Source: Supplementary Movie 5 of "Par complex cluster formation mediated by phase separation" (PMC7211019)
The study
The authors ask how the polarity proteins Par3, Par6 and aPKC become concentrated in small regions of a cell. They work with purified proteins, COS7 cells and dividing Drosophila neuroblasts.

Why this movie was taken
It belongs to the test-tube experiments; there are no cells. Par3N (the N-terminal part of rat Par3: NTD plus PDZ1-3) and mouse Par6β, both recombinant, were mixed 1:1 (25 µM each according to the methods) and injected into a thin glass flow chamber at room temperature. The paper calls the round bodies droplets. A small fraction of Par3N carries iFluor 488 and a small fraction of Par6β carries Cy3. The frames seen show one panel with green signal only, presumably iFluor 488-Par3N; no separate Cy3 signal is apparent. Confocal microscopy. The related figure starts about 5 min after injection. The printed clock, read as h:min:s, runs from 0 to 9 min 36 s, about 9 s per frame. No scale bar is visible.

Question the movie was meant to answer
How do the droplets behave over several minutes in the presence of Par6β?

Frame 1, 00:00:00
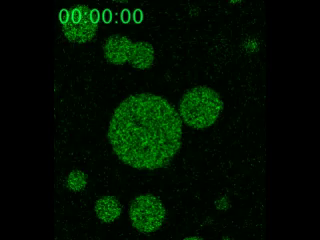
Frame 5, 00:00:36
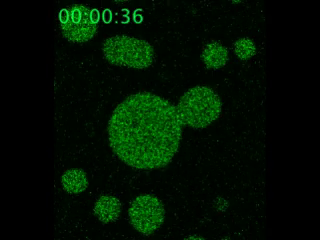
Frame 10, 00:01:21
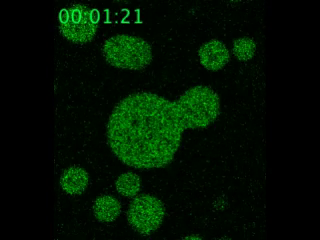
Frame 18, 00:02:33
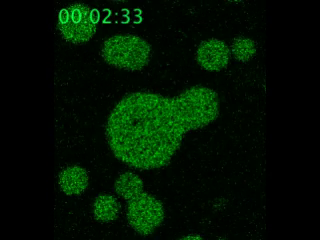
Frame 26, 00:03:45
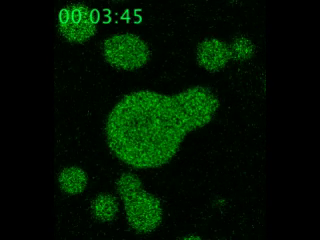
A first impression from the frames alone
Later contacts fuse more slowly than an early contact between droplets of similar size. Seen: the early pair is already necked at 0:00 and has lost its waist by 0:36. The pair below the largest droplet, of roughly comparable size, bridges by about 1:48, still has a waist at 3:45 and is smooth only by about 4:57. The upper-right pair, with smaller droplets, appears bridged at about 3:27 to 3:45 and still has a cleft at 6:09. Known: a viscous drop of fixed properties should fuse faster when smaller. Inference: this order runs against size scaling and would fit a Par3N-Par6β network that stiffens within minutes, so that the time of contact sets fusion speed. Limits: the early pair's true start precedes the movie, only three events can be compared, size ratios differ, and the later small partners are partly out of focus.

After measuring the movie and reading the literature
Do protein droplets fuse slower as they age?
In one movie of purified polarity-protein droplets, the three pairs whose contact could be timed merged more slowly the later they touched, allowing for size, but three is too few and two simultaneous contacts in another movie differed even more; the authors already say the droplets turn gel-like.

What counts against the claim comes first. Two droplet pairs that touched within about 15 s of each other in the paper's Par3N-only movie closed their necks at speeds 6- to 8-fold apart after allowing for size. That is more than the effect claimed here. The deciding tests, many pairs at each age and imaging in depth, cannot be done on these files.

The reader's timings are right. The early pair loses its waist in 36 s; the lower pair takes minutes; the upper-right pair keeps a cleft. But the early pair is already three-quarters joined at the first frame, so its speed cannot be compared at the same stage. The largest pair, left out by the reader, is the early contact that can be timed.

A thick liquid should merge faster when small. Taking the same stage in each pair and dividing by radius, the large, lower and upper-right pairs need about 1.7, 2.2 and 4.5 s per pixel at the middle threshold. All 3 of 3 timed pairs follow the order of contact, at three thresholds and after a simple correction for partly cut droplets. Three pairs would do so by chance one time in six. An earlier fit had suggested that the latest pair was no slower; its low plateau misled me and that statement is withdrawn. In plain seconds the order fails, since the big early pair is slow.

A second sign does not depend on contact time. The early pair loses its waist but stops rounding: its aspect ratio settles near 1.3, while a lone droplet stays near 1.05. The largest pair is still pear-shaped at the end (2 of 2 early pairs). Stiffening could do this, but so could sticking to the glass. Droplets of Par3N alone also stay unrounded over three minutes, so nothing here shows that Par6β is needed, and the paper's own example pair does round within 180 s.

The authors already write that these droplets become gel-like and rarely fuse after 20 minutes, and show it. Ageing of condensates, and frozen shapes from it, are known elsewhere. What remains is a hint, in three pairs, that slowing is under way between about 5 and 10 minutes.

Seen: the timings, the size-corrected order, the stalled rounding. Untested: the cause. Verdict: observation partly confirmed, interpretation undecided, general idea in the source paper.

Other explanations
1. Stiffening within minutes sets fusion speed (the reader's reading): about 0.4.
FOR: 3 of 3 timed pairs in contact order after size correction, 2- to 3-fold; 2 of 2 early-contact pairs fail to round by 9:36; the authors state gel-like transition. AGAINST: n = 3; Movie 4 scatter; the non-round shapes could be adhesion or wetting on glass (no coating is mentioned in the methods passages I read); the paper's own example pair rounds to 1.06 in 180 s, so arrest is not general at early times.

2. Focus or sectioning alone: about 0.1. FOR: isolated droplet area falls 651 to 353 px and late partners fade. AGAINST: the order survives a simple section correction; reference droplets are stable during the lower pair's neck growth, 80-200 s.

3. Hardening that needs Par6β (a qualifier on 1, not a separate share): not supported. Par3N alone also stays unrounded: central pair aspect ratio 2.05 and lower-right pair 1.67 at about 190 s, the latter flattening after about 140 s.

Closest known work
Nearest: PMC7211019 (source, opened): same droplets, gel-like with rare fusion after 20 min. Left as new: only a possible graded slowing among contacts at roughly 5-8 min after injection, n = 3.
PMC8924231 (opened): simulations of maturation competing with coalescence, freezing non-round shapes; cites experiments with reduced fusion of matured condensates. Not Par proteins.
PMC8514506 (opened): fusion time proportional to radius, the scaling used here; summarises PGL-3 relaxation slowing over 45 h.
PMC9156751 (opened): Dhh1 droplets in one sample differ in material state, some arrested; supports the scatter rival.
PMC10367440 (opened): MAP65 condensates gelate over hours and wet untreated glass, disturbing fusion; a known kind of ageing and a known confounder.
PMC6555595 (search listing only): Par3 islands in S2 cells.

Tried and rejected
- Exponential neck fits with a free plateau: rejected as the main measure, because the upper-right plateau (0.74) hid its slowness; replaced by fixed crossings. My first statement that the latest contact was no slower is withdrawn.
- 'At most 1.6-fold spread' is withdrawn for the same reason.
- Early pair in the matched-stage test: impossible, it starts at 0.74.
- Each frame's own lobe width as denominator: jumps once the lower pair joins its left neighbour after 324 s.
- Sectioning as the whole explanation: rejected by the correction, which assumes spheres and one constant radius.
- Movie 4 lower-right versus lower pair as a test of Par6β: one pair each, different movies; not used as such.
- Round end point for the large pair: an offset fits better, but the shape still drifts, so arrest is not proved.
- Movies 7 and 8: no usable fusion pairs.

